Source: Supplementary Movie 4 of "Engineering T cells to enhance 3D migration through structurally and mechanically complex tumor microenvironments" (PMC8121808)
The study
The authors build elastic surfaces with parallel nanoscale grooves and ridges, mimicking aligned tumour matrix, film T cells moving on them, and test how substrate stiffness, microtubules and contractility affect shape and migration.

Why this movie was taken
It is the high-magnification nocodazole movie, to be compared with vehicle (DMSO) controls. Activated primary human CD4+ T cells sit on a polyacrylamide nanogroove gel (G' = 50 kPa) coated with human ICAM1. Nocodazole (10 µM in the methods) destabilises microtubules. Label-free transmitted light (the methods state differential interference contrast), so no colour marker. Left: lower-magnification view, scale bar 20 µm. Middle and right: higher-magnification views of migrating cells, with no scale bar of their own; a black panel reads "Cell out of field of view". Groove direction is not labelled. The clock runs from 00:00:00 to 01:22:40, labelled "sec"; read as h:min:s, this is about 20 s per frame over 249 frames, though the methods give 10 s intervals.

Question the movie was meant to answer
What shapes and protrusions do T cells show on the nanogrooves in nocodazole, and how do they move?

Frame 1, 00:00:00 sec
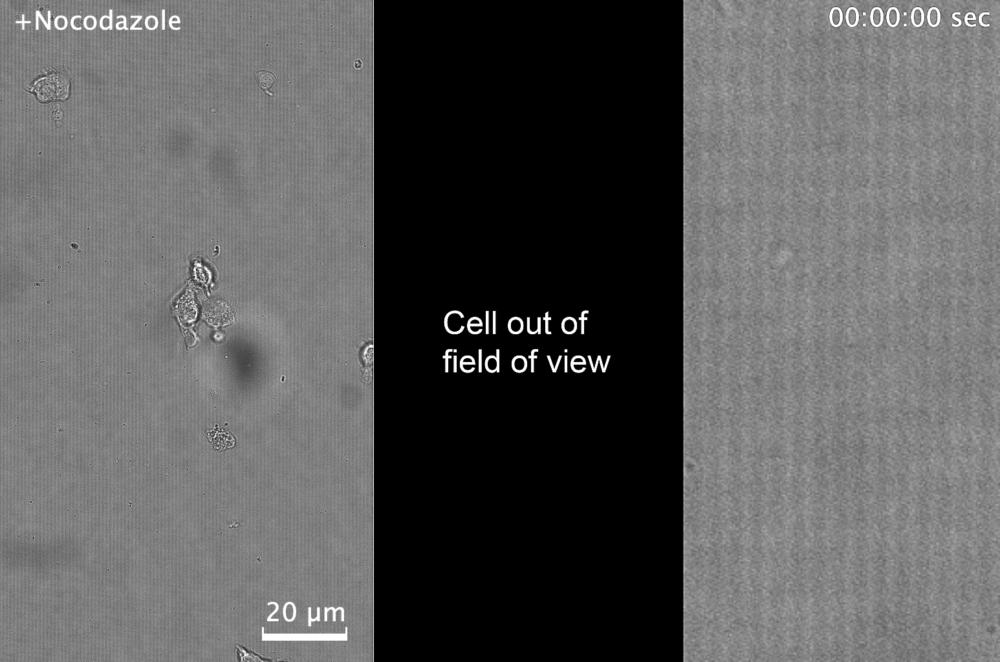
Activated CD4+ T cells are crawling, or poised to crawl, on an elastic gel whose nanoscale ridges mimic aligned tumour matrix. Their integrin LFA-1 binds the ICAM1 coating and links it to actin. In migrating T cells generally, actin polymerisation pushes out the front while myosin II contracts the rear into a uropod, where the microtubule-organising centre usually sits. Ridges can bias adhesion and protrusion along their axis, which is contact guidance. Nocodazole depolymerises microtubules; in other T cells on ICAM1 this activates RhoA, destabilises the uropod and lamellipodium and favours blebbing (PMC2808253). The movie therefore asks which shapes and protrusions T cells use, and how they move, when microtubules are lost and contractility is probably high.

The population is already varied at the start. One cell is broad and compact, about 10 µm across, with an uneven edge; a smaller one carries a thin tail. In a central cluster, an elongated cell tapers to a narrow end beside a rounder, flatter neighbour, so some cells look polarised, though a single frame cannot show which end leads. A small, coarsely granular cell below may be unhealthy. The tracked cells have not yet entered the magnified views. A fluorescence view of this same field in the companion nocodazole movie shows parallel substrate lines along the field's long axis, so the grooves probably run that way.

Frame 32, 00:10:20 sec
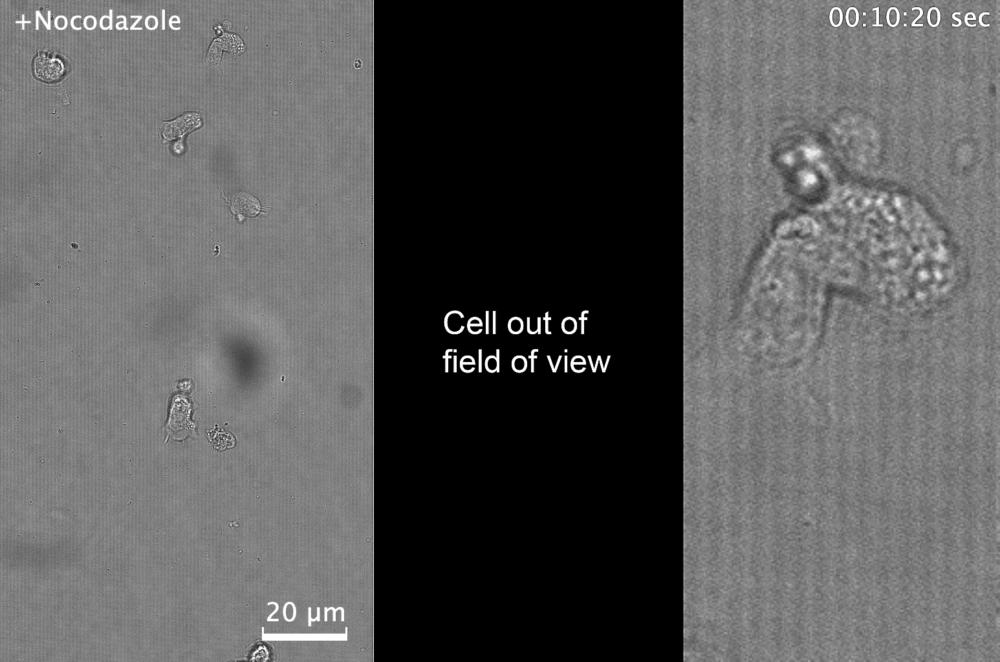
The T cells are migrating with clear front-rear polarity despite nocodazole. The central cluster has separated: two cells travel one way and the third the opposite way along nearly the same axis, at about 2-4 µm/min. This bidirectional path runs along the probable groove axis, as contact guidance predicts. Two of these cells trail a rounded knob behind a broad front, probably a contractile uropod. The coarsely granular cell has not moved, which supports poor health.

A newly arrived cell, now magnified, shows how its front can become unstable. It came in as a wedge with a wide, ruffled lamella and a narrow knobbed rear, then its front split into two lobes around a cleft. One lobe is thin and nearly free of granules, probably an actin-driven protrusion; the other holds most of the granular cytoplasm. The leading edge slowed as the rear caught up, as if the two fronts were competing. In other amoeboid cells, microtubules help retract losing protrusions, so their loss may contribute, but the DMSO comparison is needed.

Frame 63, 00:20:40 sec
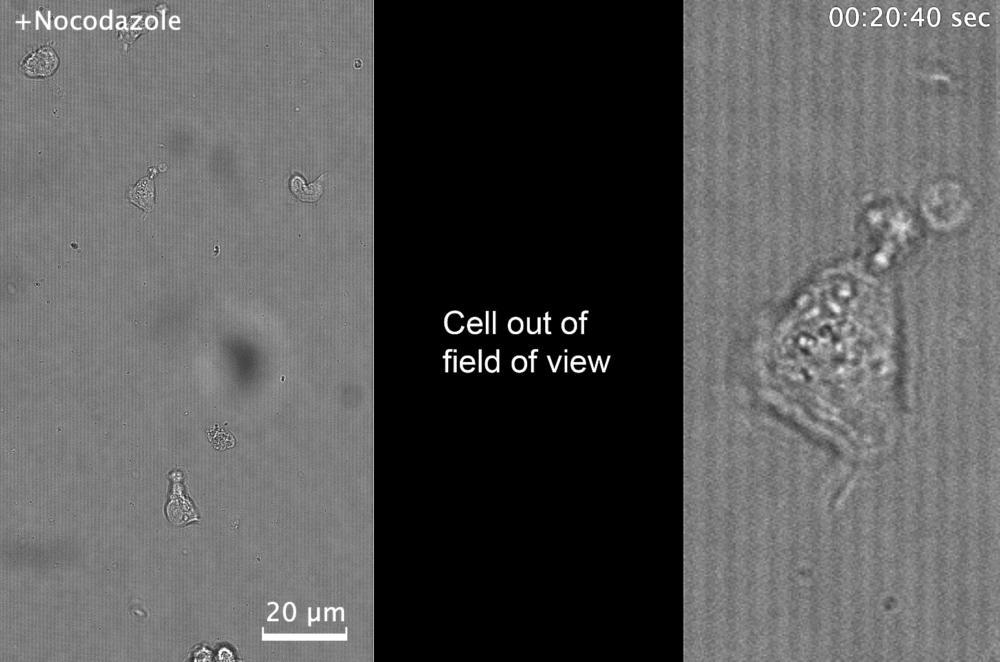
The magnified T cell resolves its competing fronts and regains a single direction. The granule-rich lobe shrank while granules filled the formerly thin lobe, whose front split again; by 13:40 two nearly equal arms straddled the rear. One arm then shortened and the cleft closed, giving a compact body by 17:20 and a wedge with a ruffled leading edge now. The cell crept at about 2.5 µm/min while split and moved at 4-4.5 µm/min afterwards, so actin-driven protrusion probably became concentrated at one front. If nocodazole acted fully, losing branches can be withdrawn without microtubules, probably by actomyosin contraction. The lower cell from the first cluster did the same independently: its front forked at 11:40-13:00 and was single again by 14:20.

The refractile rear knob persisted throughout, now on a narrow neck, so rear identity outlasted the front's instability. A round body, perhaps a bleb or fragment, travels with it.

At 17:20 it met an oppositely moving cell, and both kept going. Its own path is oblique, and a smaller cell moved sideways before stalling and curling, so any contact guidance is partial.

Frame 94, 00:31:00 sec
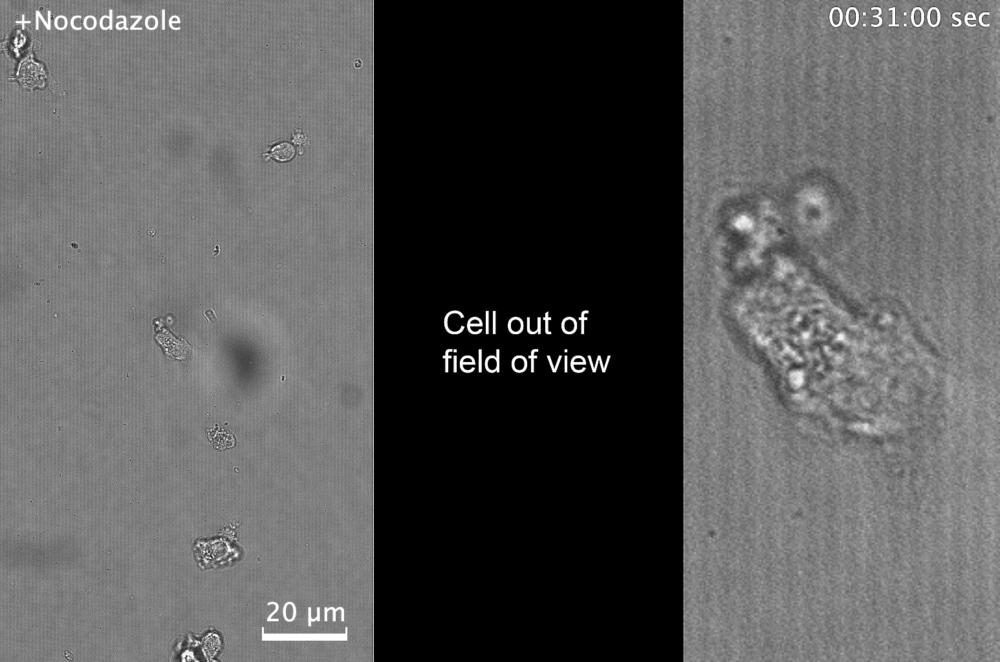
The magnified T cell goes through a cycle of stalling, contracting and protruding again, and turns without losing its rear. By 22:20 its front had buckled into thick folds with a side arm, as a lamella does when poorly anchored to ICAM1 or pulled back by actomyosin. The body was compact and refractile by 24:00, but thin protrusion already extended ahead. This became a broad, granule-poor lamella by 26:00, and speed rose from about 1.5 to 4-5 µm/min, so protrusion and adhesion probably became coupled again. The knobbed rear stayed attached, at times by a thin neck, while the front swung across the direction of travel, so steering seems to come from the front.

Other cells also remodel. The lower wedge-shaped cell changes both shape and direction: it rounded by 24:00, lost its wedge and tail, bulged out rounded lobes from about 26:00, stalled, and by 31:00 was backing along the path it had come. Lobes like these are probably blebs, which nocodazole is known to promote in T cells through RhoA and ROCK (PMC2808253), though neither is measured here. The curled cell apparently stretched into two thin, separated parts, which drew together again by 31:00; this could be one cell recoiling or two interacting.

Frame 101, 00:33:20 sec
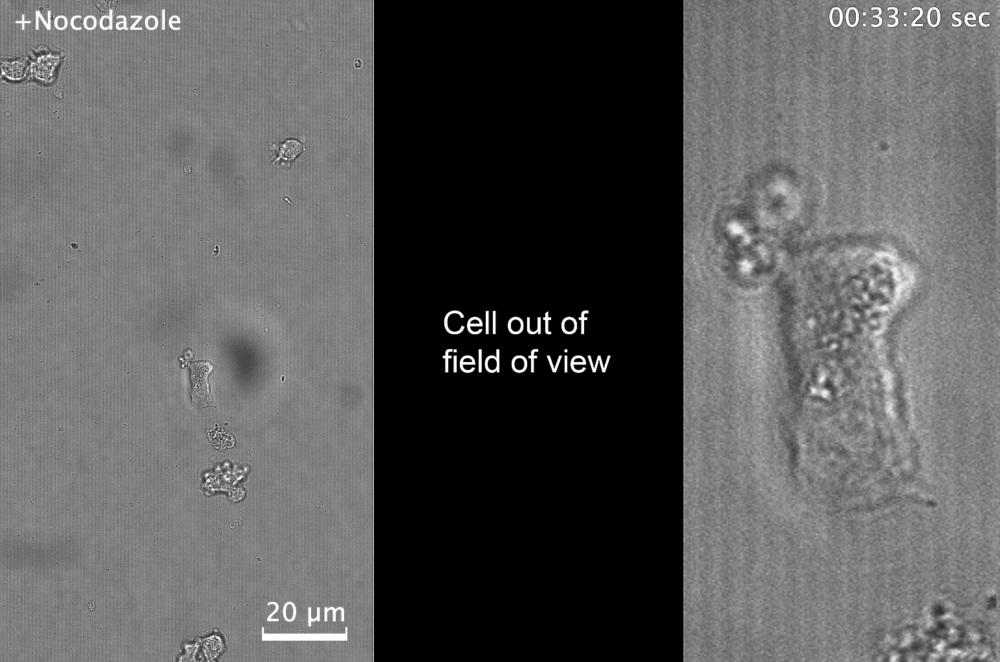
The magnified T cell turns by splitting its front and backing one branch. It advanced obliquely as a broad wedge until 32:00, then by 32:40 a pointed, granule-rich side arm and a thin lamella diverged, leaving a concave edge that was probably under cortical tension. The lamella won: it lengthened while the arm shrank to a shoulder by 33:20. This repeats the earlier front competition, but settles it in about a minute without stalling the cell (4-5 µm/min), further evidence that losing branches can be withdrawn in nocodazole. The knobbed rear stayed attached at one corner and was dragged behind.

The lobed lower cell completes its reversal and speeds up, moving about 14 µm in the last 80 s, roughly 10 µm/min. Its rounded lobes are probably blebs, as high contractility would favour, though neither pressure nor RhoA is measured. It moves almost opposite to the magnified cell's new heading, which again fits a shared guidance axis.

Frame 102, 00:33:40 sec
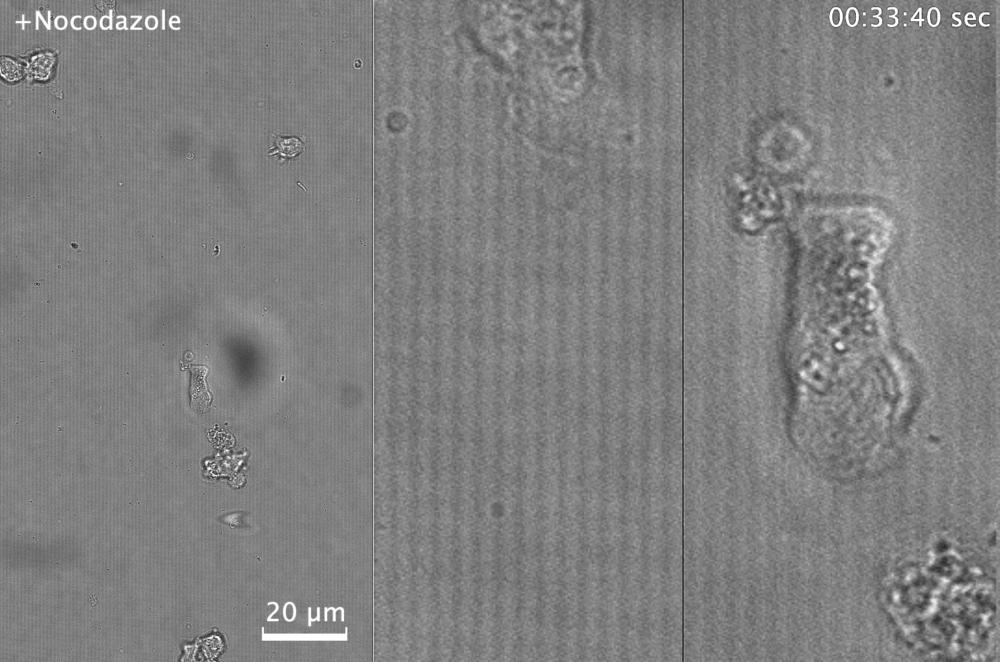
The magnified T cell is consolidating its chosen front and withdrawing the losing side arm. The front advances about 1.5 µm in 20 s while the rear follows more slowly, stretching the cell slightly. The arm is now a blunt rear shoulder, the waist has narrowed and granules string out along the new axis, probably as the cortex contracts and cytoplasm shifts behind the lamella. The front is still remodelling: the fine spike at its edge is gone, and a folded lobe bulges from one flank. The knobbed rear remains attached.

A second T cell appears in the previously blank view, with a broad, almost granule-free lamella beyond a granular body. Nocodazole therefore does not prevent thin sheet-like protrusions here, although one frame cannot show this cell's direction.

The lobed lower cell continues at roughly 10 µm/min and now abuts the immobile granular cell, so a lobed, probably blebbing, surface remains compatible with fast movement.

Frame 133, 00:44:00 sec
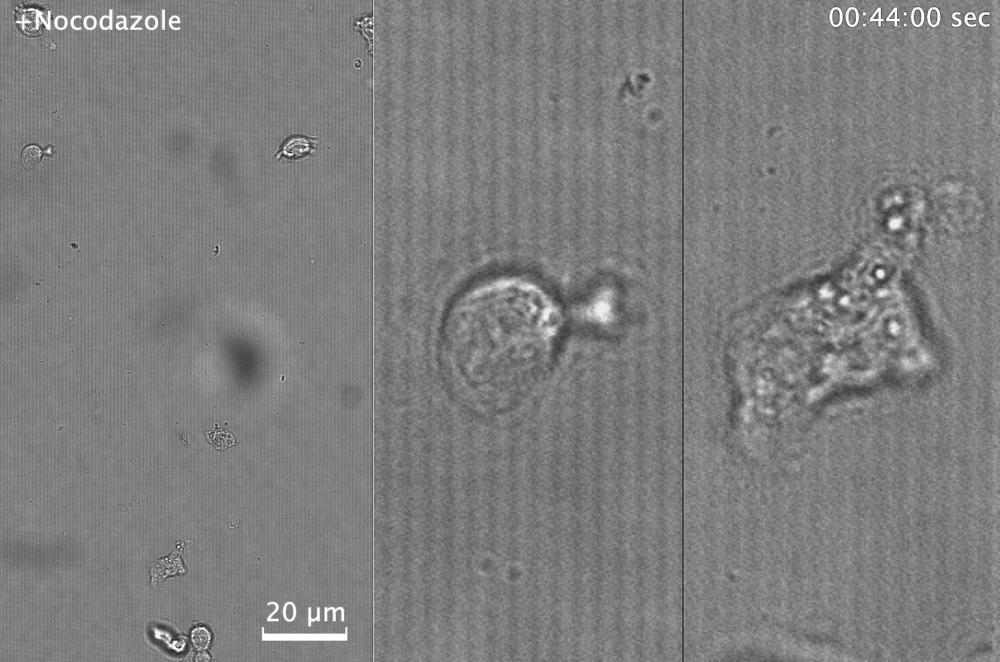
The second magnified T cell crawls by alternately elongating and contracting, and its rear knob shifts to a new side as it does so. The knob trails a wedge at 35:20, is drawn against the compact body by 37:00 and stands at the opposite corner soon after, then trails a long, bent tongue at 38:40. The body is rounded at 40:40, a broad wedge at 42:20 and round again now, with a thin front and the knob on a narrow neck, probably because actin extends the front and actomyosin then pulls the body up. It averages about 4 µm/min, obliquely to the other cells' shared axis, so guidance remains partial.

The first magnified cell covered about 43 µm, mostly at 4-6 µm/min and nearly along that axis. Its front forked by 38:40 and was single by 40:40, without clear slowing; now skewed, with a lagging corner, it has slowed to about 2 µm/min.

The lobed cell passed it and travelled about 90 µm nearly straight at roughly 10 µm/min. Its lobes fit blebbing migration, but such a steady, straight path also fits a loosely attached cell drifting or rolling.

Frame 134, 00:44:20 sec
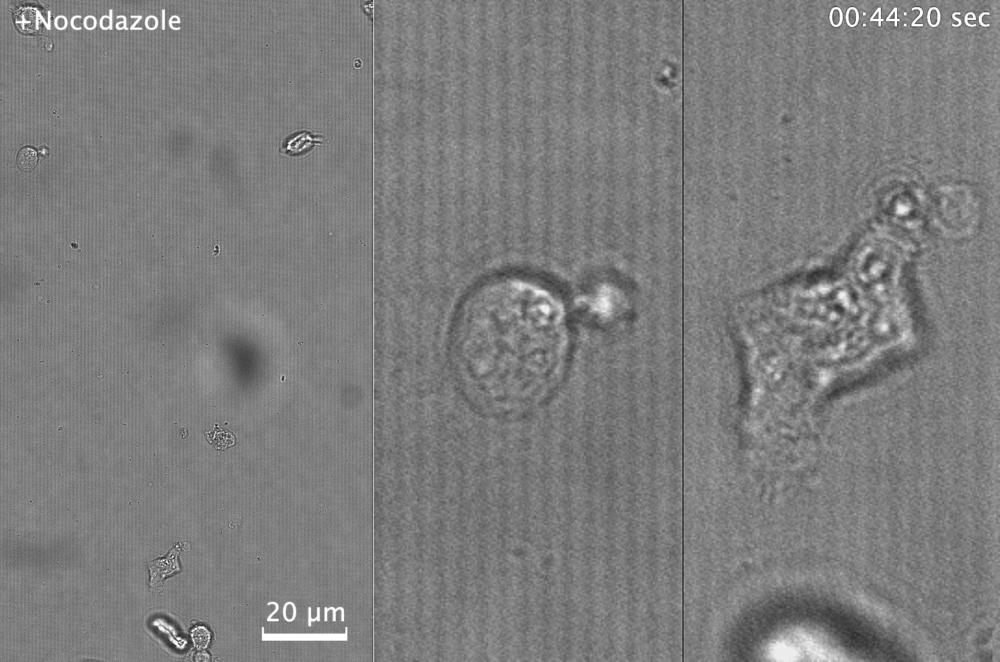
The first magnified T cell is re-polarising: it concentrates protrusion into one narrower front and so turns. Its thin, granule-poor lamella advances about 2 µm in 20 s (roughly 5-6 µm/min), while the rear knob hardly moves, so the cell lengthens instead of translocating. The flank beside the front, previously a diffuse sheet, has become a sharp concave edge running from a pointed corner. That probably reflects local actomyosin retraction between points still held on ICAM1, and granules remain largely behind the new lamella. The fine ridges at its tip could be small ruffles or actin spikes. The recent slowdown therefore probably belonged to another protrusion-then-contraction cycle.

A refractile neighbour extends toward this front, leaving a gap of a few micrometres, but no contact is visible.

The second magnified cell is in the opposite phase: its body is more rounded, and its knob has kept pace with the body's advance (about 3 µm/min), consistent with rear contraction. The two cells are thus out of phase, suggesting each cell sets its own cycle.

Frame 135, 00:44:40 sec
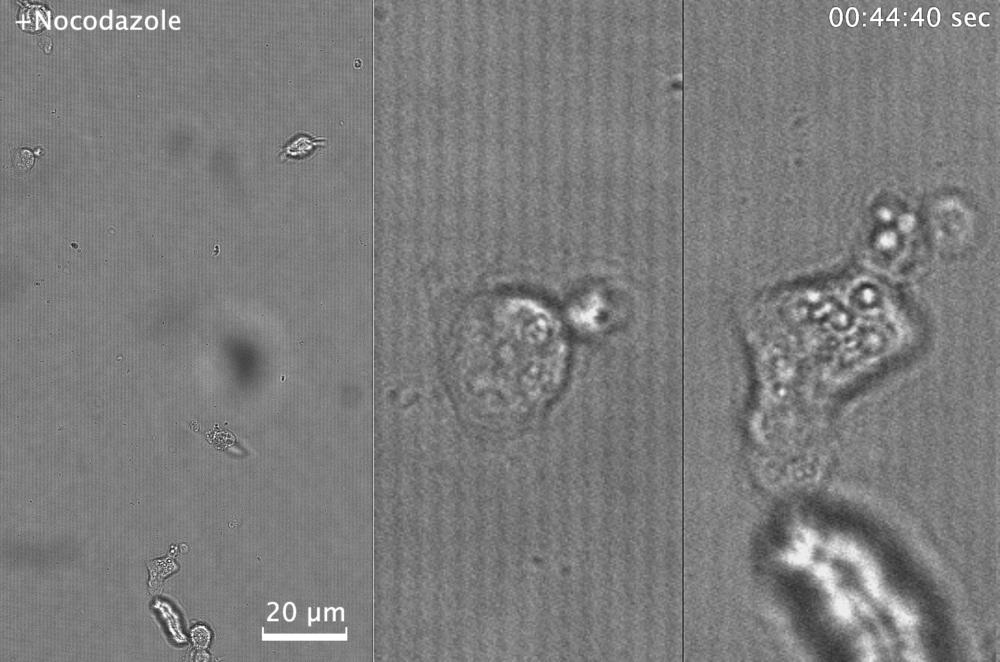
The first magnified T cell has switched from protruding to pulling up its rear. Its front hardly advances, while the knob moves almost 1 µm toward the body and the neck shortens, bringing a large vesicle into the cell body. This fits actomyosin contraction and supports the protrusion-then-contraction cycle. The fine ridges at the tip have given way to a blunt, vesicle-dotted edge.

Its refractile neighbour has closed the gap, lengthening about 3 µm in 20 s while its far end stays beside a rounded cell. The two edges now abut, so contact may be halting the first cell's lamella, although its refractile halo hides whether the membranes touch.

The second magnified cell spreads a thinner rim ahead as its knob follows at 2-3 µm/min, probably beginning another protrusion.

The coarsely granular cell, until now immobile, suddenly bears a smooth, granule-free projection several micrometres long. Such speed could suggest a bleb, but passing material or a focus change is possible.

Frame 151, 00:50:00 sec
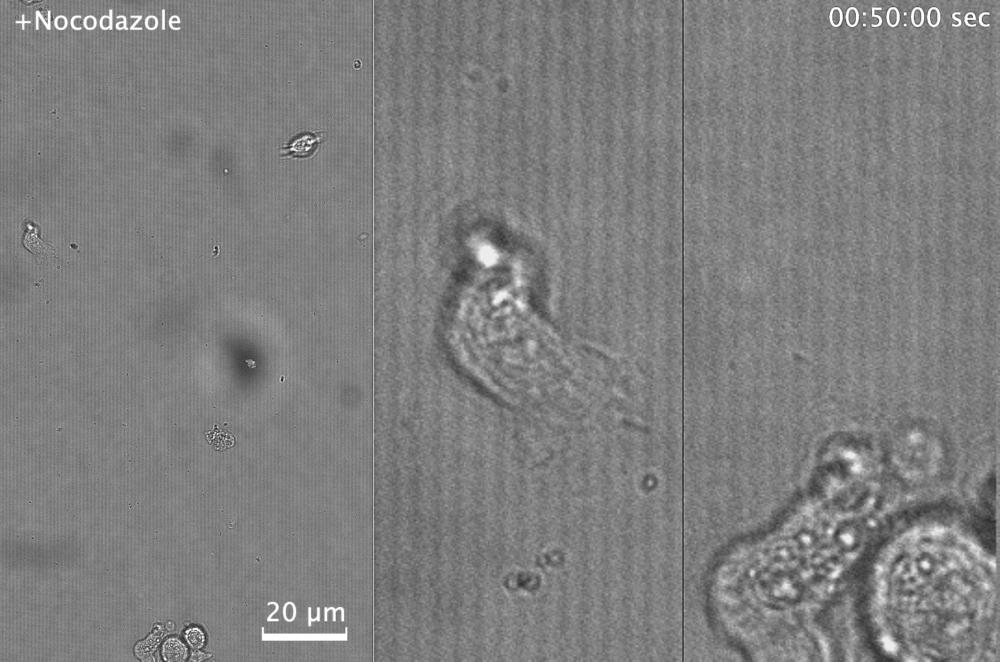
The first magnified T cell gets round an obstructing neighbour by dividing its front and then backing the unobstructed side. Its lamella first frayed into spikes and slid along the neighbour's flank. By 47:20 the neighbour had contracted over the lamella, apparently partly above it, and then rounded up. By 48:20 the first cell was draped around it, with granules mainly on one side and a thin lobe on the other. Granules have since filled that lobe while the opposite arm shrank, probably through actomyosin retraction and cytoplasmic flow. Contact therefore deflected the cell without reversing it: it averaged 3-4 µm/min, knob still trailing.

The second magnified cell repositions its rear as it turns. Its knob was drawn into the cell outline at 45:00-46:20, remaining as a bright spot inside the body, while a new lamella grew out at a different angle; by 47:00 the knob stood out again behind that new front. The cell then compacted by 48:20-49:00 and now extends a thin, frayed lamella. Its path over these minutes runs close to the other cells' axis, so the earlier obliqueness was not fixed.

The granular cell's projection vanished within a minute, which favours passing material, although a transient bleb remains possible.

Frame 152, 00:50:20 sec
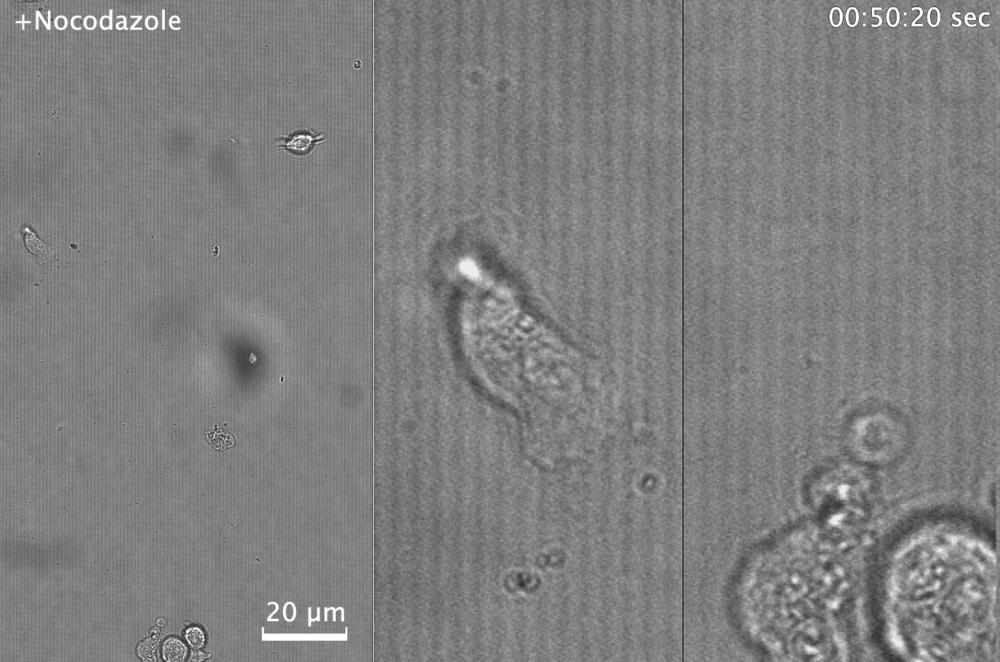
Both magnified T cells are now bringing the body and rear up behind fronts they have already chosen. In the second cell, the frayed spikes on one side of the front disappear while a smooth, granule-poor lobe remains on the other and barely advances. Granules move roughly 1 µm into the lamella, and the knob swings about 1 µm sideways into line behind the body. The bent cell thus straightens into a wedge, probably as actin spikes fold back and cortical tension realigns the rear with the surviving front.

The first cell's body slides past its rounded neighbour, which stays put. Its knob follows by about 1.5 µm (4-5 µm/min) on a narrower neck, consistent with rear contraction. The round body that travels with it has swung around the knob, from beside it to behind it, at nearly constant distance. That suggests a thin membrane tether, although no tether is visible and independent drift could also explain it.

